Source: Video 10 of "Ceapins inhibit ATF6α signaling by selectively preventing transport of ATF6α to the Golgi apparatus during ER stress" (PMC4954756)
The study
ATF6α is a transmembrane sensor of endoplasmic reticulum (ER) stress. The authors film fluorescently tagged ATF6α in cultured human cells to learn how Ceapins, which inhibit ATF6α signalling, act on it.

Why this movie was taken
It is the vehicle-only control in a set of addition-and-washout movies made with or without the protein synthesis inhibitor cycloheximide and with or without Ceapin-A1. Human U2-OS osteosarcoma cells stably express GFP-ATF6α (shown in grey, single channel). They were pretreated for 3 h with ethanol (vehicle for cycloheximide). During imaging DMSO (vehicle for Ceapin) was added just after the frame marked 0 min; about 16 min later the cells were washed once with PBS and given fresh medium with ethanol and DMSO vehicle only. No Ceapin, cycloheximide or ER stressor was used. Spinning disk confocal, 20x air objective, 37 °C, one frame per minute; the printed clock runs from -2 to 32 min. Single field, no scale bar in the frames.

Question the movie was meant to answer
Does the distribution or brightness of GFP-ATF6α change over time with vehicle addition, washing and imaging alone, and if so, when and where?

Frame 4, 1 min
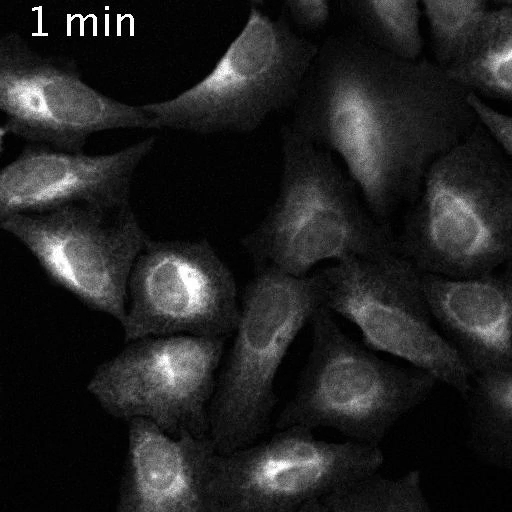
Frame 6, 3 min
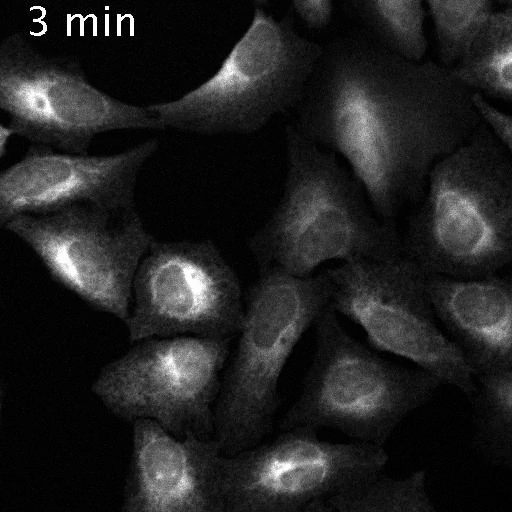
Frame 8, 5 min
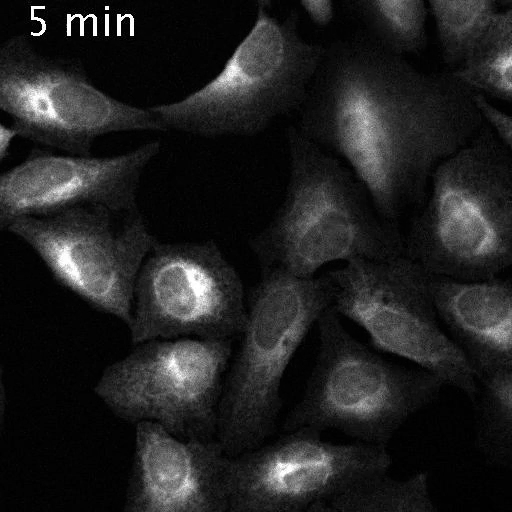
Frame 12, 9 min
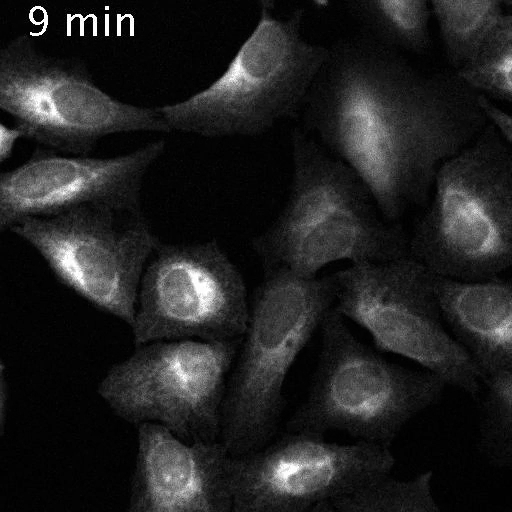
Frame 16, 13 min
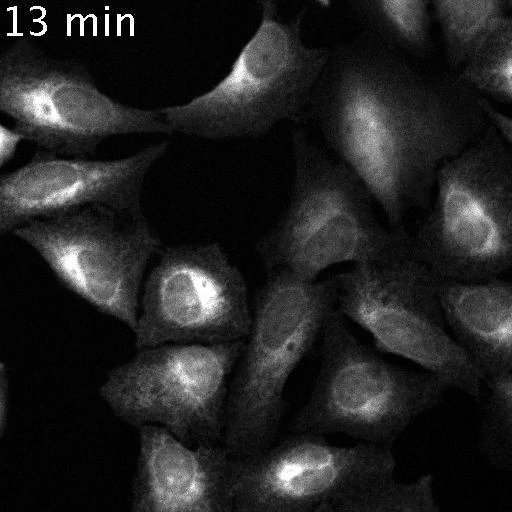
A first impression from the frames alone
One unstressed cell steadily condenses GFP-ATF6α into a juxtanuclear patch. Seen: the patch thickens from a diffuse crescent around 1-5 min into a compact bright mass by 9-13 min, and stays through the wash to 32 min. The earlier notes put the gain at about half again relative to the field, with the whole-cell signal up about a sixth. Neighbours do not follow, and the start precedes the wash. Known: stress-activated ATF6α moves to the juxtanuclear Golgi over tens of minutes, and the Golgi often sits in a nuclear recess. Inference: this may be spontaneous ATF6α traffic in a single cell without any stressor, which a population average would hide. Since the whole cell also brightens, local cell thickening or ER gathering is at least as likely.

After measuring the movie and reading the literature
Bright patch forms as one cell's nucleus reshapes
In an untreated control culture, one of 14 measured cells gathers its stress-sensor signal into a bright spot beside the nucleus over about 20 minutes, but the nucleus changes shape and the signal around the spot rises too, so ordinary reshaping of the cell centre is more likely than the stress response switching on.

The decisive test, a Golgi marker and an inert ER marker in z-stacks, cannot be run on this single-channel, single-plane movie. What follows ranks explanations for one cell.

ATF6 is an ER membrane protein that moves to the Golgi under ER stress. The first reader saw one unstressed cell gather GFP-ATF6 into a juxtanuclear patch, suggested spontaneous traffic and named cell thickening as an equal alternative.

The observation is real, in 1 of 14 measured cells. Against the field, the patch rises from 2.1 to 2.8 before the wash and to 3.1 by 20 min, then holds; its bright area roughly halves. The other 13 range from x0.72 to x1.13. Drift, saturation and global brightness do not explain it.

The trafficking reading is not supported. I tested it against thapsigargin-treated cells at matched scale. In 3 of 3, the patch grows while rings 10-30 pixels away fall to x0.63-0.87, as expected if protein leaves the surrounding ER; the patch gains 1.49-2.33 times as much as the rings. In the target the rings rise by about 20% and the ratio is about 1.2, within the 0.76-1.24 of two unstressed cells in Video 1. Ring loss alone is not specific, since one of those two also lost ring signal.

What is seen in the target instead is reshaping. The patch begins as a diffuse band across the nucleus. The core lengthens (aspect 1.44 to 1.85) over the same minutes, the lower-left nuclear rim disappears, the whole upper-right rim brightens, and the second ER crescent gains 22%. In other movies, contracting cells brighten beside the nucleus: 1 of 9 measured in Video 12, under cycloheximide, and one in Video 11, which then reverses.

Evidence against my own reading: among all 14 cells, shape change does not predict brightening (Spearman -0.15, p = 0.60), and several cells reshape and dim. The target's edge does not retract and its core does not shrink, so the contracting cells are related, not repeats. The patch also outgains its surroundings. A local focus change remains possible. I therefore claim reshaping only for this cell, at about 72%, with the cause inferred.

The paper describes resting GFP-ATF6 as ER-localised with minimal giantin overlap, and its printed panel from this movie omits this cell. The nearest outside result I opened is ATF6 cleavage without stress in ERp18-deleted cells. What is left as new is one cell's time course, useful mainly as a caution when scoring juxtanuclear brightness in single cells.

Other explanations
1. Spontaneous ER-to-Golgi traffic of ATF6 in one cell, about 12%. For: site, 20 min scale, patch gain above surroundings, other reshaped cells do not brighten. Against: no depletion around the patch, seen in 3 of 3 stressed cells; patch/ring ratio about 1.2 against 1.49-2.33; smooth rather than ribbon-like, though 20x may hide this. Untested: Golgi identity, later nuclear signal.

2. Focus or z shift confined to that cell as sole cause, about 12%; it may also contribute to reshaping. For: one confocal plane and a step at DMSO addition. Against: smooth rise over 20 min, nearest neighbour only 0.95 to 1.04, field sharpness flat.

3. New synthesis, about 3%: window total only +4-5% by 15 min against +34% for the patch.

4. Display, drift or saturation, about 1%: handled by normalisation and tracking.

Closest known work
PMC4954756 (source, passages and figures opened): nearest. Same cells and tag, stress-driven juxtanuclear Golgi clusters, ER pattern at rest. No single resting cell with a growing patch is described.

PMC6670016 (passages opened): nearest outside paper. ATF6 is cleaved without added stress when ERp18 is deleted. Differs: knockout, blots, not single live cells.

PMC13090131 (passages opened): SLC33A1-deleted CHO cells send ATF6 to the Golgi constitutively; the reporter has partial basal activity in parental cells. Differs: mutant, populations and fixed views.

PMC6588346 (passages opened): Ceapin tethering to ABCD3; nothing on spontaneous patches in the passages read.

PMC7290758, PMC8944254, PMC11286266: search results only, not opened.

Left as new: one cell's patch time course, with an ordinary explanation more likely. Seven searches found no such single-cell report.

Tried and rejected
- Shape change as a general predictor of brightening: tested on 14 cells and failed (Spearman -0.15, p = 0.60), so the explanation is limited to the target.
- Peak over own-cell mean as a traffic score: not decisive; Video 7 late values discarded because cells enter the window.
- A check output was cut before Videos 2 and 1; checks replace it. Video 2 and 1 ring values are not field-normalised, so compare the patch/ring ratio. Rings also fell in one of two unstressed Video 1 cells (b, x0.78-0.85), so ring loss alone is not specific.
- Fixed-box lower nuclear-lobe value rejected because the nucleus leaves the box; no reliable nuclear-signal test was made.
- Edge retraction of the target looked for and not seen.
- Video 11 crop was not motion-tracked, its integral also rose (3851 to 4521) when the cap brightened, and those cells had Ceapin before washout.

